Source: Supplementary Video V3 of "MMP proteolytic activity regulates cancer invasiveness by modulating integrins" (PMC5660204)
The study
The authors culture human cancer cell lines (MCF-7, MDA-MB-231 and HT-1080) on collagen I-coated polyacrylamide gels and test what matrix metalloproteinases (MMPs), enzymes that cut the extracellular matrix, do for cell shape, adhesion, movement and mechanics.

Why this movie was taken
It is the drug-treated member of a set of random 2D motility movies of MDA-MB-231, a highly invasive breast cancer line; the companion movies show untreated and DMSO (vehicle) cells. Cells sit sparsely on a stiff gel (4.6 kPa) in medium with 2% serum and GM6001, a broad-spectrum MMP inhibitor (10 µM in the methods). Filming began after 8 h of incubation. Transmitted-light imaging, 20x objective, no fluorescent marker. The coloured dots and lines are drawn on top and appear to be manual tracks of individual cells; colours repeat and seem only to tell cells apart. Some cells are not tracked. One frame every 10 min for 3 h (19 frames); no printed clock. Scale bar 50 µm.

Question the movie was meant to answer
How do MDA-MB-231 cells move on a stiff collagen-coated gel when MMP activity is inhibited, in speed and in directionality?

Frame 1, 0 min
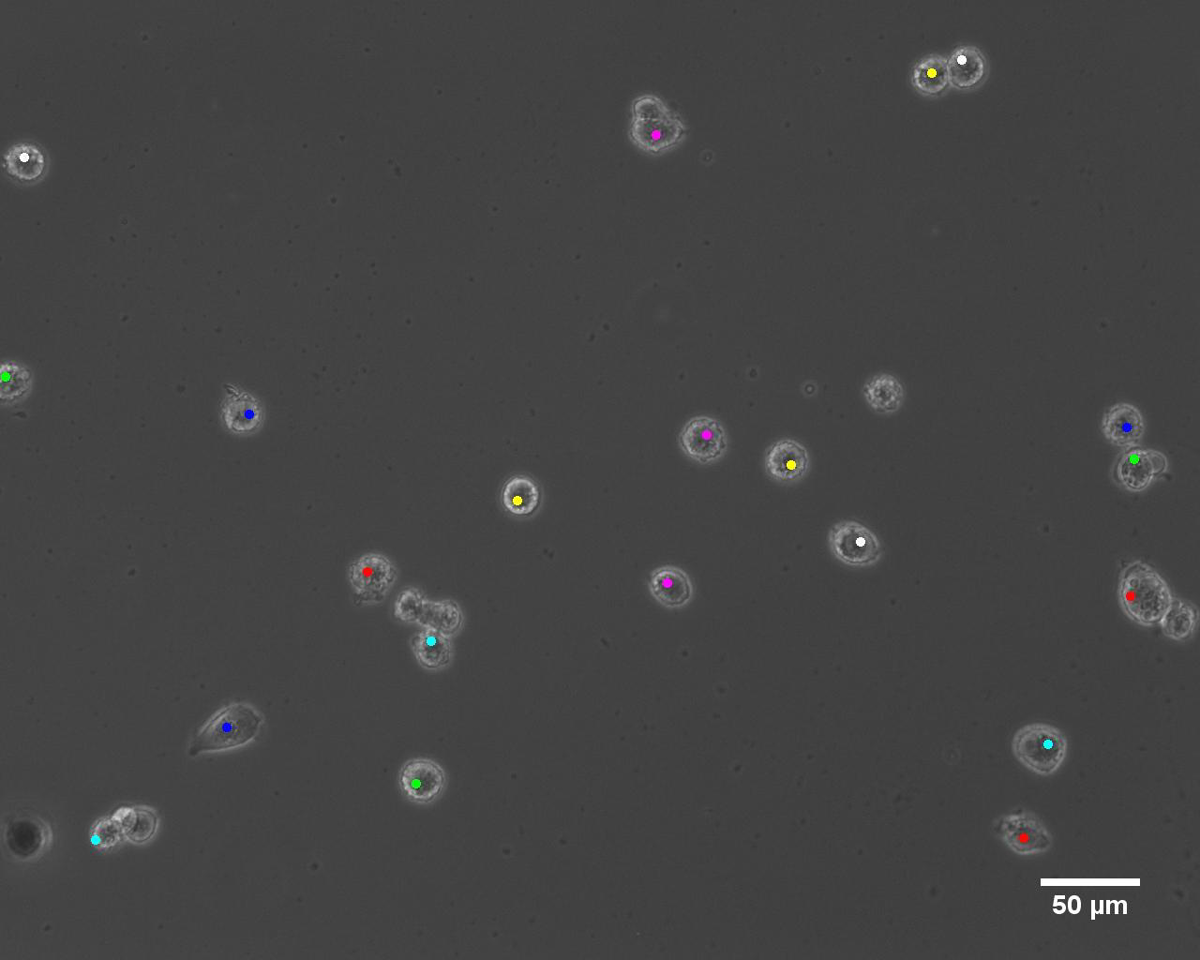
These are MDA-MB-231 cells, highly invasive, mesenchymal-like breast cancer cells, sitting sparsely on a thin collagen I coat over an elastic gel. Such cells normally grip collagen through integrins, chiefly α2β1, which link it to actin. Actin polymerisation pushes a lamellipodium forward, myosin II pulls on the adhesions, and the rear lets go; speed depends on how well grip, traction and release are balanced. MMPs, some anchored in the plasma membrane, cut collagen and also shed surface receptors. On this flat surface no fibre mesh blocks the way, so GM6001, which chelates the catalytic zinc, tests whether proteolysis matters for adhesion and polarity rather than for clearing a path.

After 8 h of incubation, most cells are still compact and round, about 20–25 µm across with bright phase edges, so they are poorly spread and show no obvious front or rear. Only one cell, at lower left, is clearly polarised, with a broad body tapering to a pointed end that is probably its tail. A few others bear small ruffles or bleb-like bulges, and several touch in pairs or small clumps. The weak spreading fits impaired adhesion or traction under MMP inhibition, but this frame alone cannot separate that from effects of the gel, low serum or vehicle, nor show whether the cells move.

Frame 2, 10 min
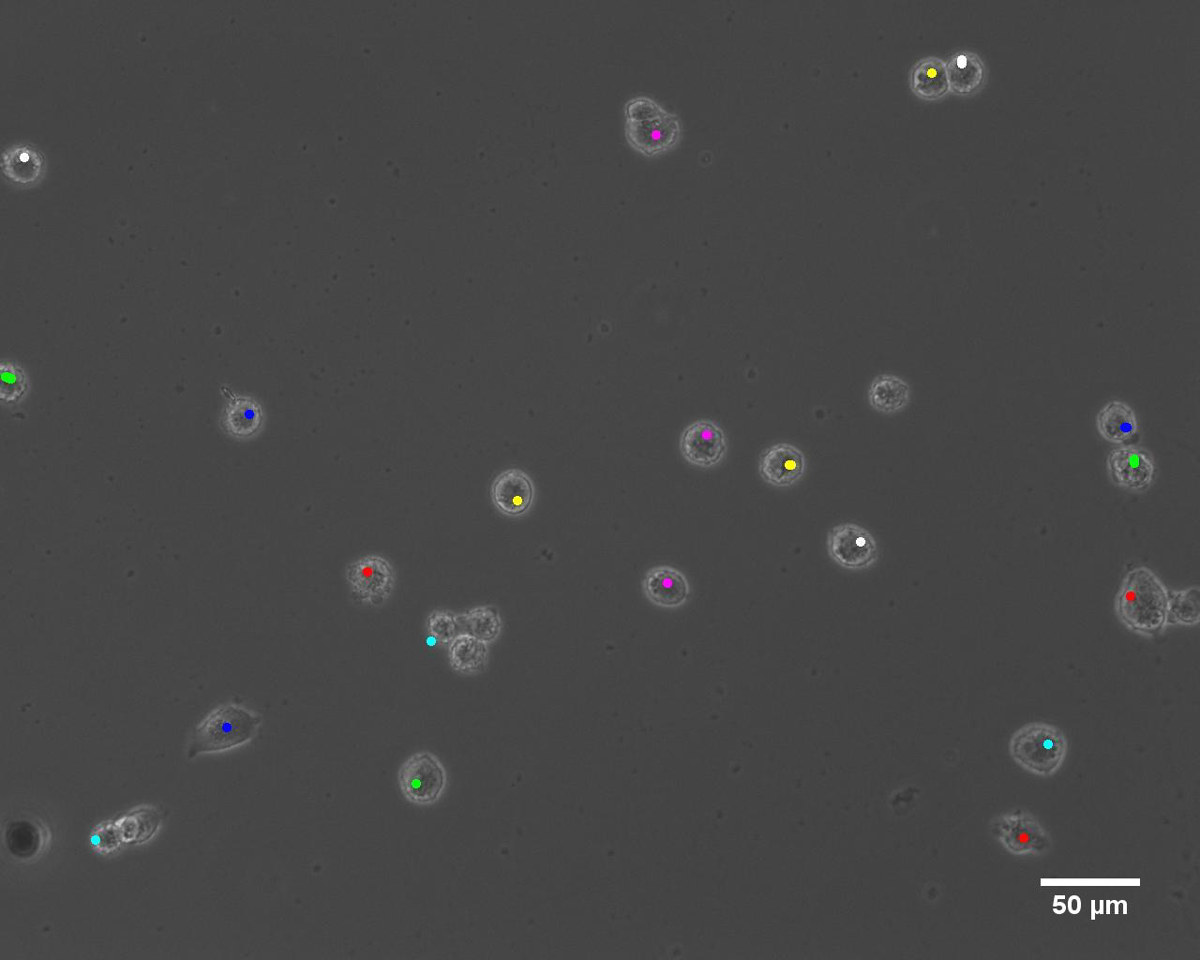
Most cells remain round and nearly in place, shifting only a few micrometres, so their cortex is active without yet producing clear locomotion. Two isolated cells, one near the centre and one below the clump of three, lose some of their bright edge and grow slightly broader, suggesting they are flattening as integrins engage collagen. Elsewhere a large bulge has gone from the lower cell of a right-hand pair, while small blebs persist on the cell beside the clump. Blebs generally form where pressure lifts membrane off the actin cortex. The polarised cell keeps its tapered end and shape but barely advances.

The exception is the clump of three, which shifts about 18 µm as a unit and turns slightly. With no visible leading edge, and at nearly 2 µm/min, it was probably carried by fluid while loosely attached, rather than crawling. Its displacement would therefore inflate apparent cell speed. Cell-cell contacts evidently held through the move.

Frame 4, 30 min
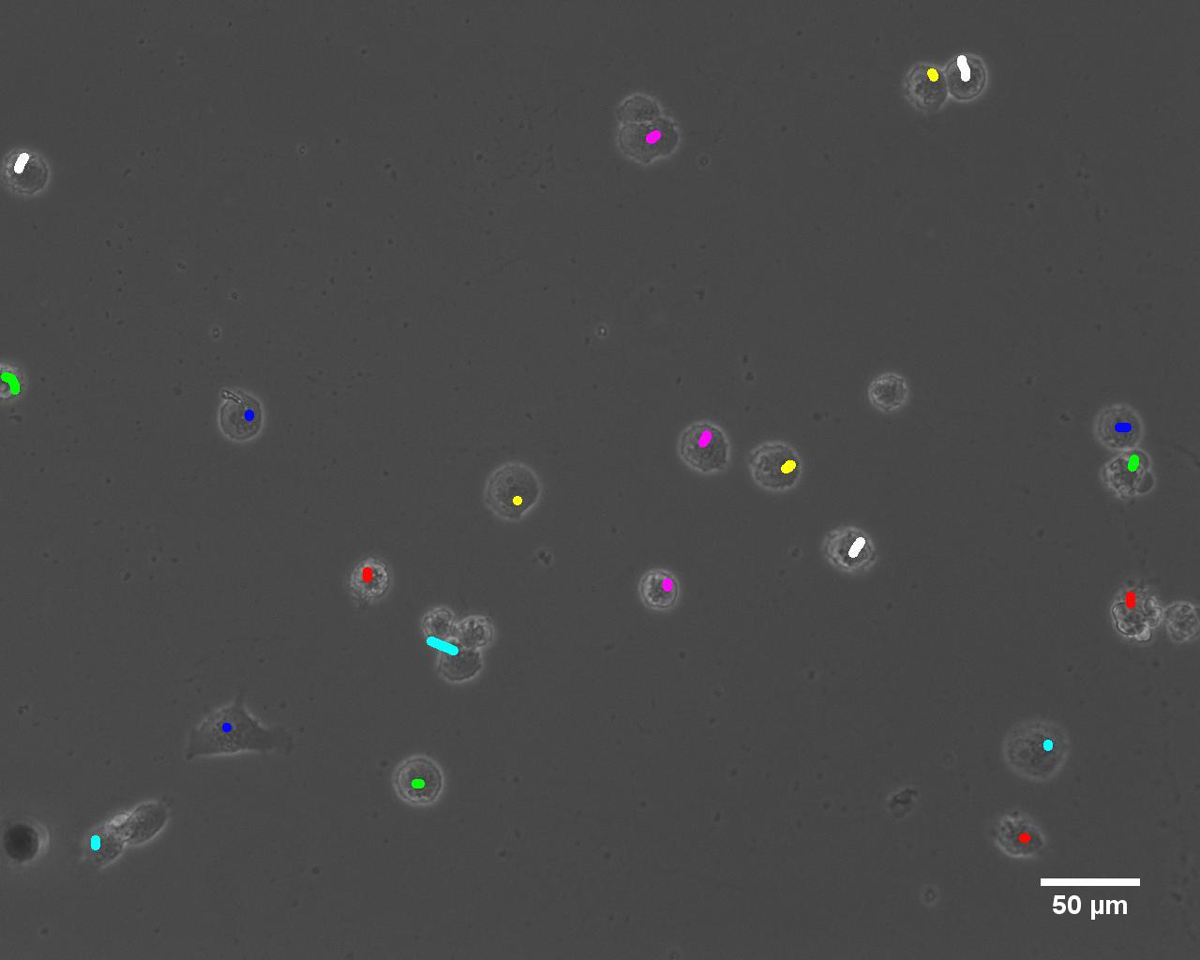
Several cells are now spreading outward without choosing a direction, probably because branched actin pushes the rim out all round as new integrin-collagen adhesions hold it. The isolated cell near the centre widens from about 22 to 28 µm, the one at lower right reaches about 33 µm, and both lose their bright edges, while their centres barely move. In the clump, which now stays put, the lower cell also flattens, as does the lower-left pair. Adhesion is therefore slow or weak under GM6001, not blocked; recovery from handling before filming could also explain spreading this late.

The polarised cell goes further: it sends out a broad protrusion opposite its pointed end, then a thin spike from its flank, lengthening from about 37 to 54 µm. Its body stays in place, so the competing protrusions have not become locomotion.

Spreading is not universal: the large cell at the right edge contracts and turns rough-edged, and the cell right of the clump rounds up, perhaps because contractility outpaces adhesion.

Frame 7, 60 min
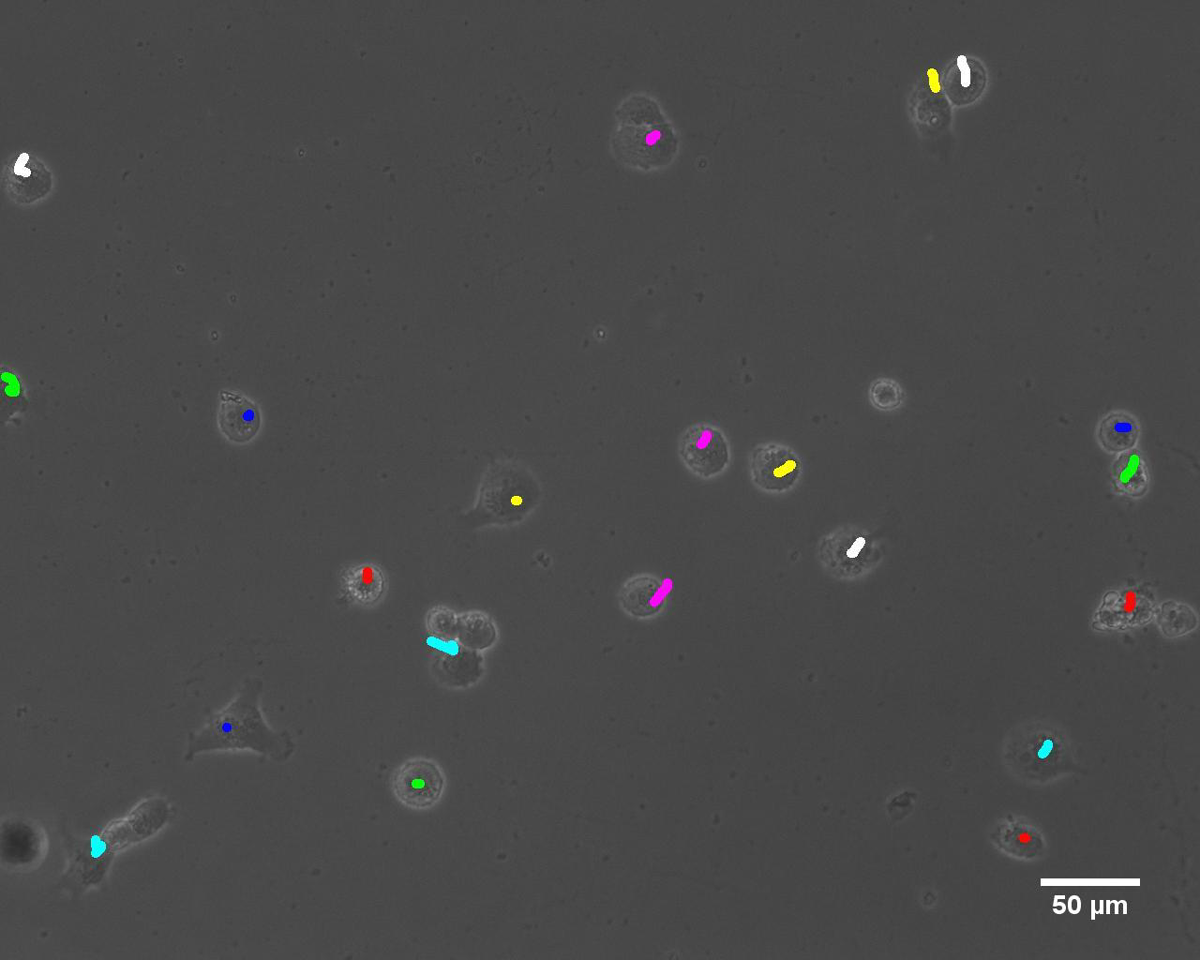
Several spread cells are now breaking symmetry, the step between spreading and crawling. The isolated cell near the centre, a plain disc at 30 min, grows a tapered extension on one side by 60 min, and the cell at lower right forms a smaller point at its rim. Actin growth and adhesion have probably become concentrated at one part of the edge, yet neither body moves far. The cell above and left of the lower-right one flattens from about 25 to 33 µm and by 60 min sends out a first faint, thin arm while its centre stays still.

Real displacement begins in a few cells. The left cell of the upper-right pair elongates and shifts about 10 µm behind a faint, thin front, roughly 0.3 µm/min, still touching its neighbour. The outer cell of the lower-left group also advances a thin protrusion, and the cell cut by the left edge starts to flatten. The polarised cell broadens its flank spike into a third arm but stays put, perhaps held by opposing traction.

Many cells remain round, so MMP inhibition has not abolished polarity, though without controls any slowing is unproven. The right-edge cell keeps remodelling large blebs, consistent with weak cortex-membrane attachment, high contractility or early death.

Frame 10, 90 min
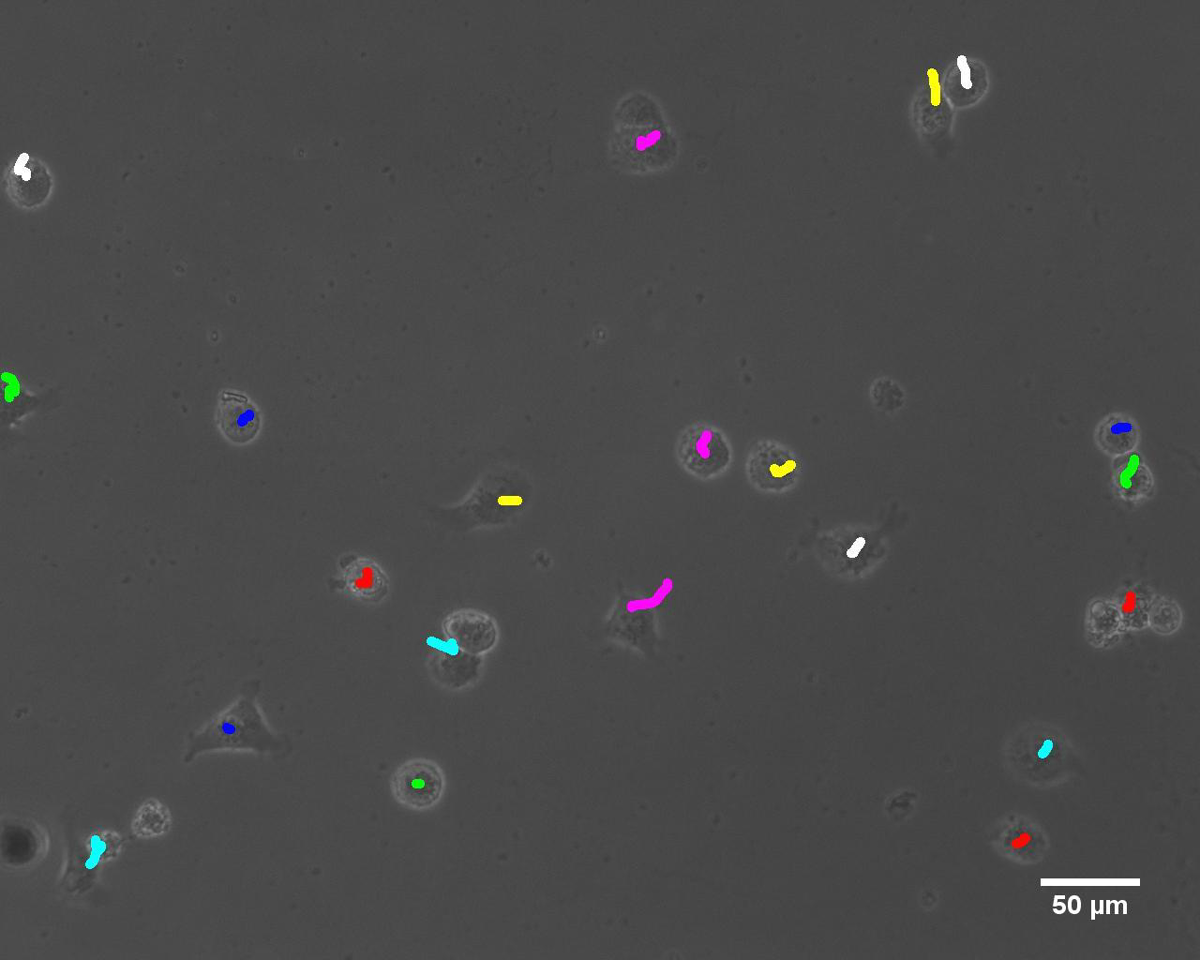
More cells are moving from rounded to polarised, and their paths now diverge. The isolated cell near the centre crawls: its tapered extension lengthens, its opposite edge retracts, and its body follows by about 7 µm in 30 min. That extension is therefore a working front, with probably enough integrin grip to bear traction and a rear that can still release without MMP activity. The rounded cell below and to its right flattens abruptly between 70 and 80 min into a several-pointed shape, and its centre shifts by some 10–15 µm, partly through uneven spreading. The cell cut by the left edge opens a broad, fan-shaped front.

Protrusion alone is not enough. The cell to the right of centre grows thin arms on opposite sides and the three-armed cell keeps its shape, yet neither travels, consistent with opposing traction.

Other cells fail. The untracked round cell above the two-armed one loses its bright rim within 10 min, between 70 and 80 min, and leaves a faint, rough body of about the same 18 µm width, probably because its membrane ruptured and its contents leaked out. In the lower-left group, the two bodies beside the tracked cell turn rough and separate by 80 min. They were already distinct at the start, so detachment of two blebbing cells is likelier than division. The clump's upper two bodies merge into one outline; each had its own rim until 60 min, so overlap or engulfment is likelier than one cell with a large lobe.

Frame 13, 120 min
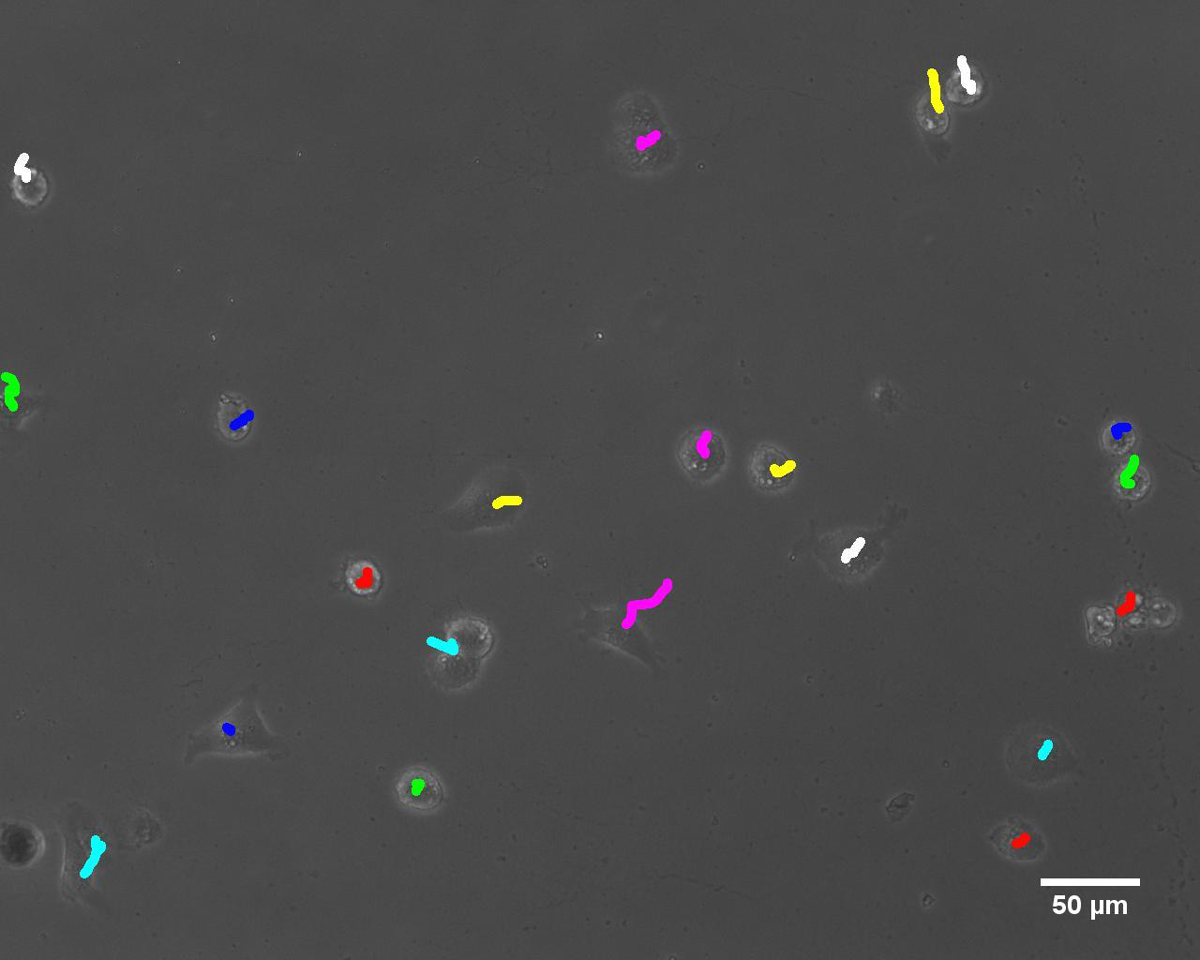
Motility stays patchy, and the cell that moves most also turns. The several-pointed cell below centre sends a long arm to one side and draws into an elongated form at least 45 µm long, while its tracked body advances roughly 9 µm, veering from its previous heading. The body moves at an angle to the arm rather than along it, so the arm is probably a side attachment and not the winning front. The earlier crawler near the centre slows to about 3 µm despite keeping its extension, and the three-armed cell remains stationary, so polarity still does not guarantee transport.

In the lower-left group, cells are lysing. The detached body smooths by 100 min, throws out pale balloons about 13 µm wide by 110 min and is a faint, textured disc by 120 min; the smaller body beside the tracked cell balloons and fades in the same steps. In other cells, apoptotic blebbing can progress to membrane ballooning and lysis (PMC5216131), which fits this sequence far better than a daughter cell respreading, though no death marker is present. The tracked partner is now long and flat, so death has not spread to it. In the upper-right pair, the right-hand cell loses its smooth rim from 100 min and starts to bleb.

A focus shift at 120 min makes round cells look smaller, so their apparent contraction is uncertain.

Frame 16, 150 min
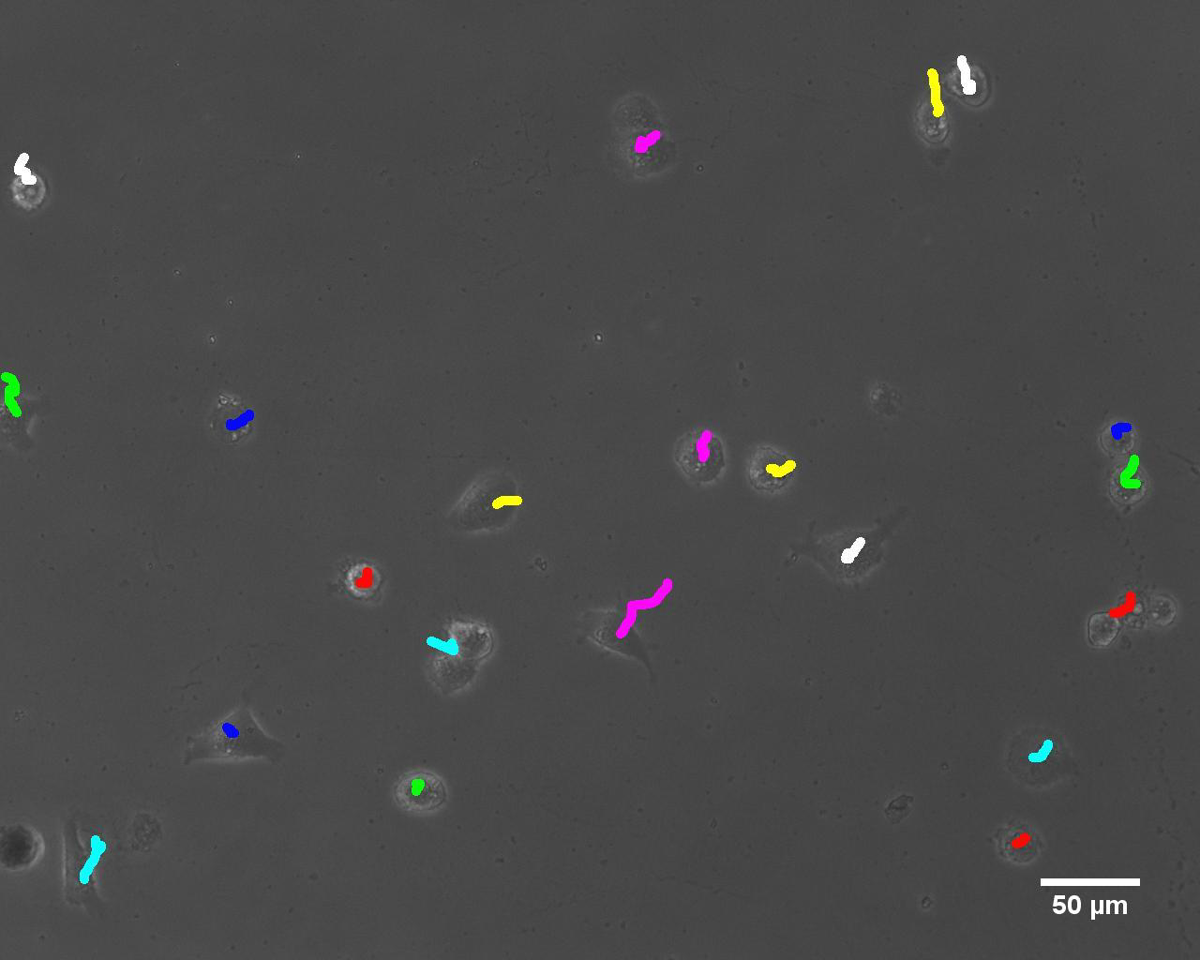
Shape keeps changing while transport almost stops, so keeping a stable, productive front seems harder for these cells than making protrusions. The fastest cell, the several-pointed one below centre, holds its new heading but slows to about 4–5 µm in 30 min, roughly 0.15 µm/min, once the shared drift of the field is removed. Its long arm thins and curves away from the travel direction, as a side or trailing attachment would. The earlier crawler near the centre keeps its taper yet is essentially stalled.

The cell right of centre draws its edge taut between its two opposite arms without moving, as expected if contraction pulls against anchored ends. The lower-right cell stays spread and keeps its small point, also without travelling, while the rough cell below it becomes rounder.

The isolated round cell to the left of the crawler, with a rod-like particle at its rim, swells into a pale ring at 140 min and is a faint, rough remnant by 150 min, probably another lysis. The right-hand cell of the upper-right pair pushes out a pale bleb almost as wide as itself at 140 min and takes it back by 150 min, so its cortex can still recover. At the right edge, the blebbing body becomes one smooth outline by 140 min, through either cortical recovery or swelling. The detached lower-left body stays a static, faint disc, as expected of a dead cell.

